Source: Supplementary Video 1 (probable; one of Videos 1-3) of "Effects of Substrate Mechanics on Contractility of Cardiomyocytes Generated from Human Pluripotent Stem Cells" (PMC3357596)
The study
The authors place neonatal rat cardiomyocytes, or cardiomyocytes made from human pluripotent stem cells (H9 embryonic or 19-9-11 induced), on polyacrylamide gels of 4.4 to 99.7 kPa stiffness and use traction force microscopy to measure the stress the cells exert.

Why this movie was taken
It is an example of the raw recordings used for the stress measurements, about 24 h after seeding. Which of the cell types and which stiffness are shown is not stated; no drug treatment is mentioned. Grey is transmitted light (the cell); green is 0.72 µm fluorescent beads fixed in one layer at the gel surface, used as position markers. Single panel, confocal, 20x objective, 37°C. The methods give 3.75 frames per second for about 5 s, which fits the 19 frames here. A white scale bar is drawn, but its length is not stated.

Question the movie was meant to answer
Does the cell change shape or position during the recording, and do the beads beneath and around it move, where and how far?

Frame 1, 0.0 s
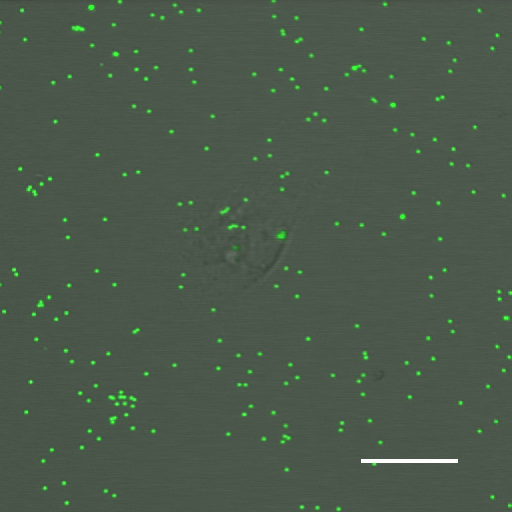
A single cardiomyocyte, rat or human stem-cell-derived, lies spread on an elastic gel about a day after seeding. Its granular centre, probably nucleus and packed organelles, forms a thicker body that ends along one side in a smooth rim bowing outward. Beyond the body the cell thins into faint sheets: narrow processes fan out from its upper flank and a broad lamella spreads from the opposite lower flank, so these flanks are the two ends of a long axis that the rim lies alongside. Myofibrils often line up with a cell's long axis, though no sarcomeres are visible here.

In a beating cardiomyocyte, an action potential lets calcium enter and triggers more release from the sarcoplasmic reticulum. Calcium binding to troponin frees actin for myosin, the sarcomeres shorten, and integrin adhesions pass the pull to the gel. Calcium is then pumped away and the stretched gel helps the cell re-lengthen. Beads fixed in the gel surface should therefore be drawn toward the cell during each twitch and spring back, with displacement falling off with distance; for a given displacement, a stiffer gel means more stress.

One frame cannot show whether the cell is relaxed, mid-twitch or quiescent, because there is no unloaded bead reference. Beads under the body and around its two ends and its rim are the ones to watch, with distant beads as the stationary control. Two dim spots beside the centre may lie out of the bead plane, so they are less trustworthy markers.

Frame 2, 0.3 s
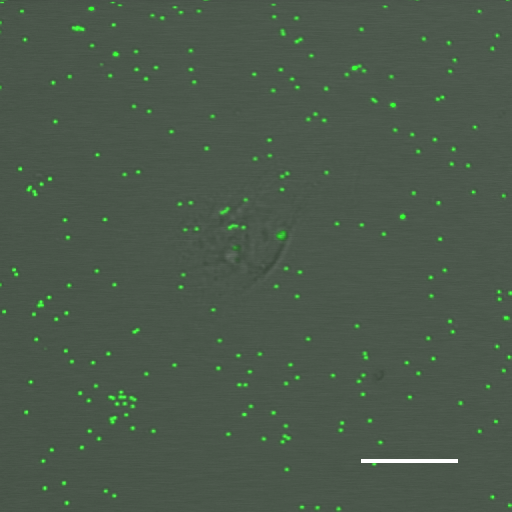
The cell neither shortens nor pulls further on the gel over this quarter-second: its curved border stays in place, and the beads beneath it and just outside that border sit where they did, as still as the distant ones. The slight change in outline of the large bead cluster at the cell edge is no more than scan noise, since its neighbours do not follow it.

Equal bead positions mean the cell's load on the gel is about the same at both moments, not that it is zero. A steady resting tension, probably carried by non-muscle actomyosin through the adhesions, would be invisible here. The simplest reading is a pause between beats, with calcium low and cross-bridges mostly detached, but a quiescent cell would look identical. A plateau of contraction is less likely, and a very brief twitch could have fallen between the two samples.

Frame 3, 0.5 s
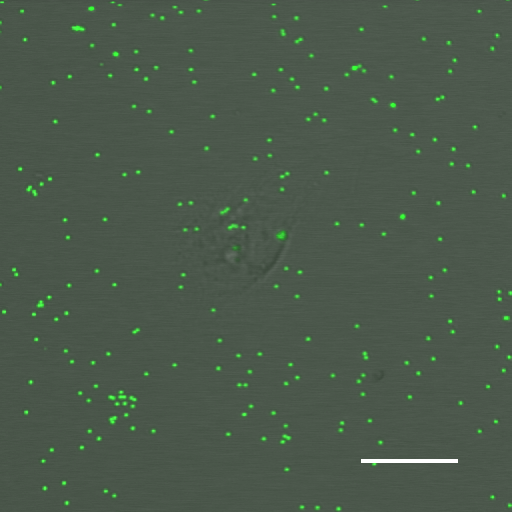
The cardiomyocyte still does not twitch: its border, the granules inside and the beads beneath and beside it keep their places, so the cell's pull on the gel has not measurably changed across three samples and about half a second. The large bead cluster at the border changes its outline again without shifting, and the beads around it do not follow, so it reports no deformation.

A longer stillness makes a held contraction less likely: in isolated human stem-cell-derived cardiomyocytes a beat lasts only about 0.2-0.3 s at half its height [PMC3356329]. The cell is probably in diastole, with calcium pumped back into the sarcoplasmic reticulum and few cross-bridges attached, though a non-beating cell is not excluded.

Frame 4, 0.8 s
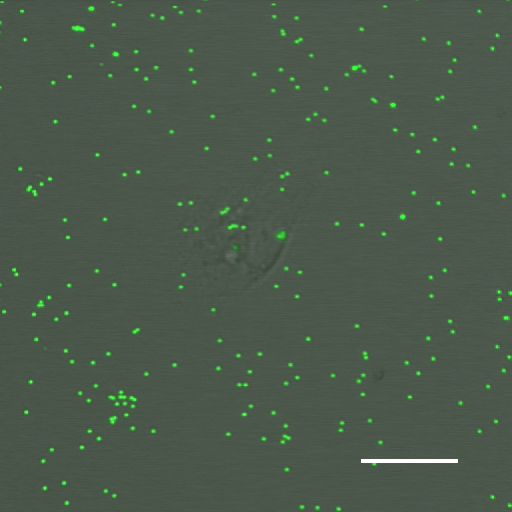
The cardiomyocyte stays mechanically quiet over this interval too. The beads under its body, beside its curved rim and far out on the gel all hold their positions, so its traction has not measurably changed in the four samples so far, about 0.8 s. The rim and a granule just inside it look slightly crisper, but the rim has not moved inward and the beads next to it have not been drawn toward the cell. This is therefore not evidence of shortening, and small fluctuations in transmitted-light contrast explain it better.

A pause of this length is still compatible with a beating cell. Cultured cardiomyocytes often beat about once a second or slower, and between beats calcium stays low, so troponin and tropomyosin keep most myosin off actin. If this cell is pacing itself, its membrane may be drifting toward threshold, but neither voltage nor calcium is reported here. A non-beating cell, or twitches missed between samples, also remains possible.

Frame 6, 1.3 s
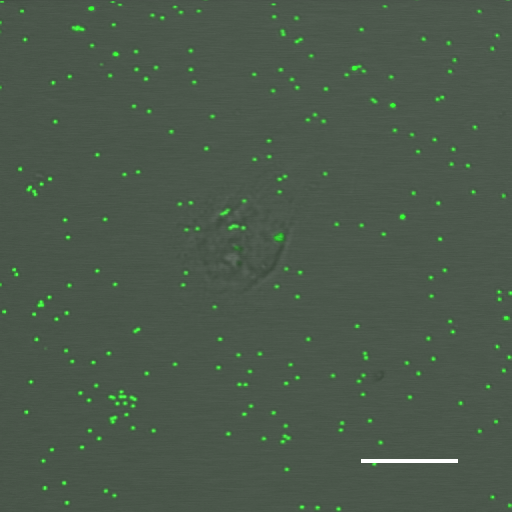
The cardiomyocyte contracts: it shortens along its long axis and pulls the gel inward from both ends. At 1.1 s only the beads around the lower flank show a trace of pull, about a tenth of what follows. By 1.3 s the beads at the upper flank, with the large cluster at the rim, have shifted toward the cell centre, and beads at the opposite lower flank have moved the other way, also inward. The largest shifts are about 4% of the scale bar. Beads near the centre move less and distant ones stay put, so this is gel deformation, not stage drift.

The pull therefore develops within about a quarter-second, as expected when calcium release lets cross-bridges form and adhesions transmit sarcomere shortening. Opposed pulls suggest myofibrils aligned mostly along this axis, though sarcomeres are not visible. As the cell shortens, the lower part of its curved rim bulges outward by up to about 2% of the scale bar, and the beads just outside it edge outward by only about 0.5%. The body probably widens or thickens to keep its volume, instead of pulling on the gel at its side. The earlier stillness now looks like rest before a beat, not a non-beating cell. Peak force may not be reached yet.

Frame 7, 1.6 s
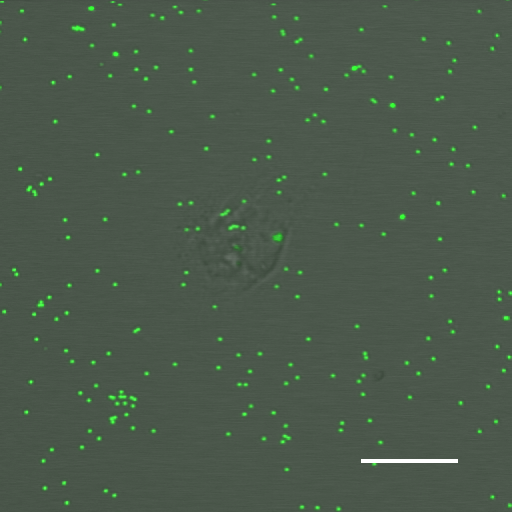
The cardiomyocyte reaches a slightly stronger grip on the gel, so the twitch had not fully peaked at 1.3 s. Beads at the upper flank and the large cluster at the rim move further toward the cell centre, by roughly 1% of the scale bar, for a largest total shift of about 5%. Those at the opposite lower flank creep inward against them by less than half as much. Smaller inward shifts extend a little beyond the upper flank, while beads outside the lower rim and far away stay put, so the gel is again being squeezed along the same axis. The lower rim still bulges outward, but a little less than before.

Attached cross-bridges are probably holding the sarcomeres short against the gel's elastic resistance, with calcium not yet cleared enough to let them detach. Most of the pull, some 80-85%, was already present at 1.3 s. The end-to-end difference probably reflects the line-by-line scan, which reads the upper flank before the lower one, so it does not show that one end lags. On that reading the rise took about 0.3-0.4 s and needs no unusually slow calcium release. A peak between samples cannot be excluded, and axial relaxation is not yet visible.

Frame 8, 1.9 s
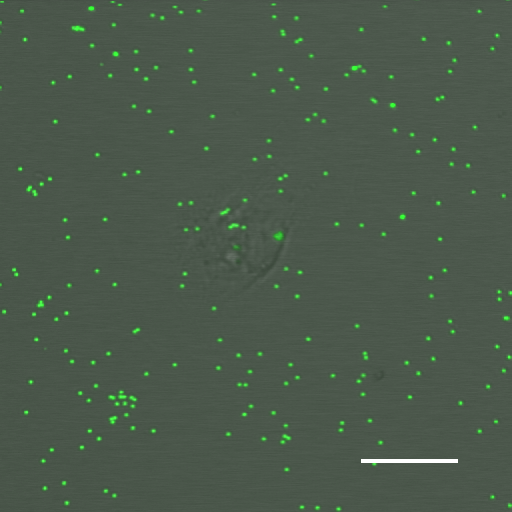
The cardiomyocyte is relaxing and letting the gel recoil. Beads near the upper flank and the large cluster at the rim reverse direction and move away from the cell centre, while those at the opposite lower flank move outward the other way. The largest shifts are about 2% of the scale bar. They shrink with distance, and beads outside the lower curved rim and far away barely move, so the release follows the same axis as the pull. The lower rim, which had bulged outward, is back within a small fraction of its resting place, so the body has lost its extra width before it has regained its length.

Calcium is probably being pumped back into the sarcoplasmic reticulum and out across the membrane. As it leaves troponin, cross-bridges detach without being replaced, and the stretched gel and elastic proteins such as titin re-lengthen the cell. The reversal shows that the gel is behaving elastically.

Peak pull fell near 1.6 s, between the neighbouring samples. About half of it was released in this one interval. Later bead positions must show whether the cell has fully returned to rest.

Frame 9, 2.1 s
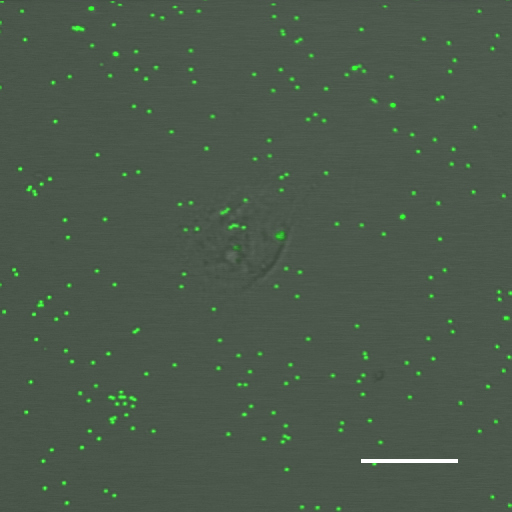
The cardiomyocyte is still relaxing, and the gel keeps recoiling along the axis on which it was squeezed, but by a smaller step. Beads at the upper flank move further from the cell centre and the large rim cluster shifts outward with them, while beads at the opposite lower flank move outward the other way. The largest shifts are about 1.6% of the scale bar, and those at the lower flank are about 1%. They fade with distance, and beads outside the lower curved rim barely move.

Cross-bridges are probably still detaching as calcium is cleared, with the remaining elastic load re-lengthening the cell. The first interval of release returned about half of the peak displacement and this one about another quarter, as expected if the pull decays at a rate that falls with the force left. Around a quarter of the peak displacement remains, up to 1.5% of the scale bar, so the cell is not yet at rest. Relaxation already spans roughly half a second, longer than the rise, which keeps slow calcium removal or slow cross-bridge detachment plausible, though neither is measured and it does not identify the cell type.

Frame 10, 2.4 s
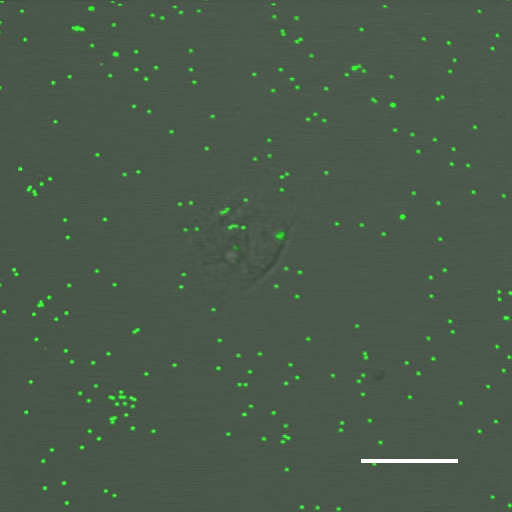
The cardiomyocyte is nearing the end of its relaxation, and the gel's recoil is slowing. Beads at the upper flank still edge away from the cell centre and those at the opposite lower flank move outward the other way, by about 0.4-0.8% of the scale bar, against up to 1.6% in the previous step. These shifts are small but several times the typical jitter of distant beads, and their opposite directions follow the contraction axis, so the release is real. Beads at both flanks keep only about an eighth of their peak displacement. The large rim cluster barely moves in this step and keeps about a quarter of its own, so it is now lagging behind the gel around it.

The recoil probably slows because few cross-bridges remain to detach as the last calcium is removed, and because the gel has less stored strain to drive re-lengthening. Slow viscoelastic recovery within the cell could add to this tail and would fit the lag of the cluster if it is attached to the cell; polyacrylamide itself is nearly purely elastic [PMC7334032].

Relaxation now stretches over roughly 0.8 s from the sampled peak. Complete rest is not yet shown.

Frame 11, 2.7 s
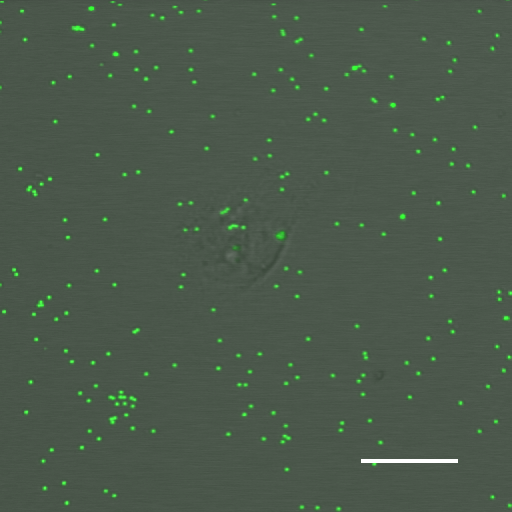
The cardiomyocyte has all but stopped re-lengthening, and its twitch is essentially over. Beads at the upper flank, the large rim cluster and the lower-flank beads shift outward by only about 0.3-0.5% of the scale bar. The steps are small, but they share the release axis and exceed the jitter of most distant beads, so a last trace of recoil is still visible. Beads at the flanks keep about 5% of their peak displacement, while the cluster keeps nearly a fifth of its own.

Most cross-bridges have probably detached, with calcium back near its diastolic level, although any steady resting tension would remain invisible. The fall in pull to this level took roughly 1.1 s, some three times as long as its rise. A fall slower than the rise is usual in heart muscle, where calcium removal and cross-bridge detachment lag behind activation.

The cell rested for about 1.1 s before this beat. If its rhythm is regular, the full cycle must last more than about 2 s, so the beads should now stay still for several frames. An earlier pull would point to irregular pacing.

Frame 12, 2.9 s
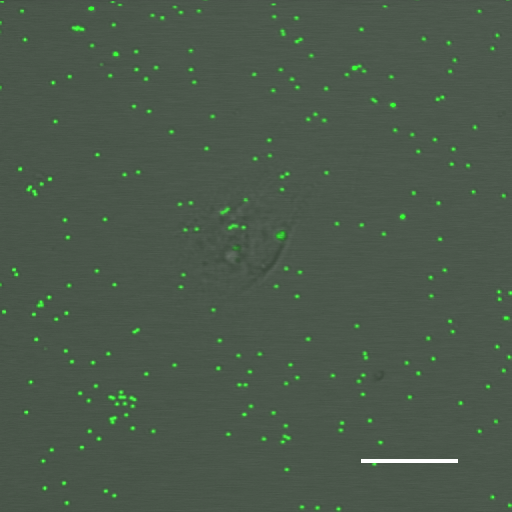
The cardiomyocyte is now very close to rest, and its pull on the gel hardly changes. Beads at both flanks hold their positions nearly to within the jitter of distant beads and are within a few percent of full recovery. The large rim cluster still creeps outward by about 0.2% of the scale bar, with roughly an eighth of its shift left to recover. The rim looks a little sharper but has not moved, so this is not a change in cell shape.

This near-stillness supports the reading that the gel had almost fully relaxed by 2.7 s. The twitch, from first pull to last clear recoil, took roughly 1.5 s. Calcium is probably low again, with troponin and tropomyosin blocking most cross-bridges while calcium stores and membrane channels recover for another beat, though none of this is labelled. The slower cluster may be attached to the cell and follow a passive recovery inside it.

Comparing this relaxed state with the peak near 1.6 s gives the stress added by the beat, but any steady resting tension would be missed. One quiet interval cannot yet show whether the rhythm is regular.

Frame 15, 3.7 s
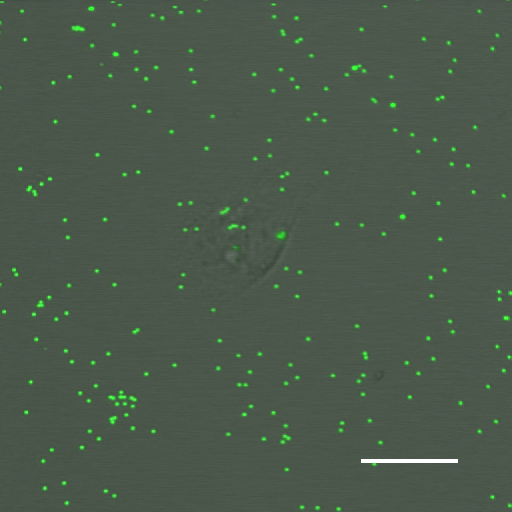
The cardiomyocyte stays in diastole, with no new twitch. The beads at both flanks and the curved border hold their places to within the jitter of distant beads, so the cell's pull on the gel has been steady for about 0.8 s. A beat like the last one, spread over several samples, could hardly have been missed. Only the large rim cluster keeps creeping outward, by about 0.4% of the scale bar, and it is now almost back where it began.

The stillness of the flank beads supports the reading that the gel relaxed by about 2.7-2.9 s. The cluster's slower return, with no matching movement at the flanks, probably reflects passive recovery of the cell or of its attachment there, not remaining cross-bridge pull on the whole gel. Calcium is probably low and cross-bridges mostly detached, although steady resting tension would not show.

At least 2.4 s have now passed since the pull began, so if the cell beats regularly, its rate is below about 25 per minute. This fits the rest of at least 1.1 s before the first beat, but one beat cannot establish a rhythm. Slow self-pacing, irregular firing and a single spontaneous beat all remain possible.

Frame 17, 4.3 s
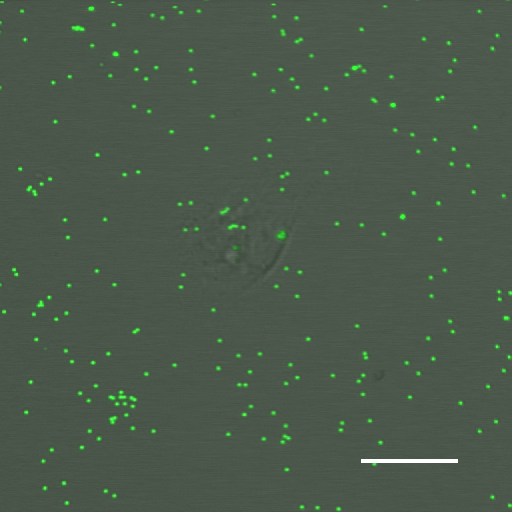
The cardiomyocyte remains in diastole, with no second twitch. Beads at both flanks, the large rim cluster and the curved border keep their places through 4.3 s. The cluster only changes its outline again, without moving toward the cell, so the added pull on the gel is still undetectable.

This quiet period has lasted about 1.4 s since 2.9 s, slightly longer than the rest seen before the beat. At least 3 s have passed since the pull began, so any regular rhythm must be slower than about 20 beats per minute.

No neighbouring cell touches this one in the field, so any beat must probably arise from its own membrane rather than from current passed through gap junctions. A strong resting potassium current or weak pacemaker currents could delay its return to threshold, but voltage is not measured. Slow, irregular and one-off firing remain indistinguishable.

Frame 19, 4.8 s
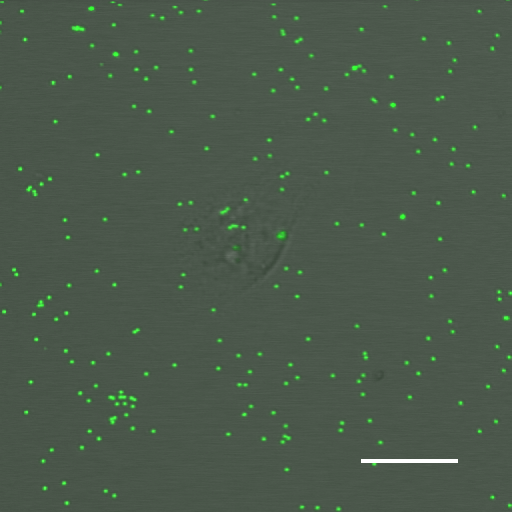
The cardiomyocyte ends the recording in diastole, without a second beat. Beads at both flanks and the large rim cluster hold their places through 4.8 s. The curved border fades slightly but does not move, so the cell is neither shortening nor spreading.

The quiet period has now lasted about 1.9 s, and at least 3.5 s have passed since the pull began, so any regular rhythm must be slower than about 17 beats per minute. Calcium probably remains low, with few cross-bridges attached and the membrane below threshold, though none of this is measured.

The movie therefore captures one twitch: opposed inward pulls of a few percent of the scale bar near the cell, then an elastic return without visible migration. That gives the stress added by one beat, but converting it to force needs the gel stiffness, and resting tension needs a cell-free bead reference. Whether this beat belongs to a slow rhythm, an irregular one or stands alone remains unresolved.

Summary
A cardiomyocyte pulls on its gel when calcium, released after an action potential, lets myosin bind actin. The sarcomeres shorten, and adhesions pass the load to the gel. As calcium is cleared and cross-bridges detach, the strained gel helps the cell re-lengthen. This sequence is known from other work; here only the gel's deformation and faint cell outlines are measured. The cell kept a steady load until about 1.1 s, then pulled inward from opposite ends of its long axis by 1.3 s, with the largest sampled pull at 1.6 s. About half of the displacement was released by 1.9 s and three-quarters by 2.1 s; some 5% was left at 2.7 s and little by 2.9 s. The twitch therefore lasted about 1.5 s, with relaxation longer than the rise. No second beat followed by 4.8 s, and the beads ended where they began, so the cell deformed the gel reversibly. Whether this beat was part of a rhythm is unknown, as is any steady resting tension.

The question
The movie largely answers it. Bead motion is clear: between 1.1 and 1.6 s, beads at the upper flank and the large rim cluster moved toward the cell centre, while lower-flank beads moved the opposite way, also inward. The largest shifts were about 5% of the scale bar at the upper flank, 4% at the cluster and just under 4% at the lower flank. By 2.1 s about 1-1.5% remained, and 4.8 s matches 0.0 s. Beads outside the lower curved rim moved about 0.5% outward, and distant ones stayed put. The cell did not migrate. It did change shape briefly: granules inside it were drawn together along the long axis, and the lower curved rim bulged outward by up to about 2% at 1.3 s and was nearly back by 1.9 s. The thin outer sheets are too faint to follow. Absolute distances need the scale bar's length.

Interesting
First, the cell pulls mainly along its long axis, between the processes at one end and the broad thin sheet at the other, while the side rim bulges and beads beyond it hardly respond. Its myofibrils may run along that axis, with the body widening or thickening as it shortens. I am fairly sure of the directionality, less of the cause; staining alpha-actinin and vinculin after traction mapping, with Z-stacks during a beat, would test it.

Second, the twitch is long, about 0.7 s at half its height against 0.2-0.3 s reported for isolated human stem-cell-derived cardiomyocytes [PMC3356329], and at least 3.5 s passes from its start without another. Companion recordings of this study show one with a single twitch and others with beats roughly 2 to 3 s apart, so a slow rhythm would not be unusual here. Slow calcium removal could prolong the beat, and weak pacemaker current could delay the next. The timing is solid within sampling; the mechanism is a guess. Longer, faster recordings with calcium and voltage indicators would test it.

Third, the large rim cluster returns more slowly than the flank beads: it keeps about a quarter of its shift at 2.4 s and an eighth at 2.9 s, and is nearly home only by 3.7 s. It may be stuck to the cell and follow passive recovery of the body, or report slowly released strain in the gel beneath it. I am unsure which. Z-stacks with a membrane dye, then imaging after cell removal, would distinguish these.

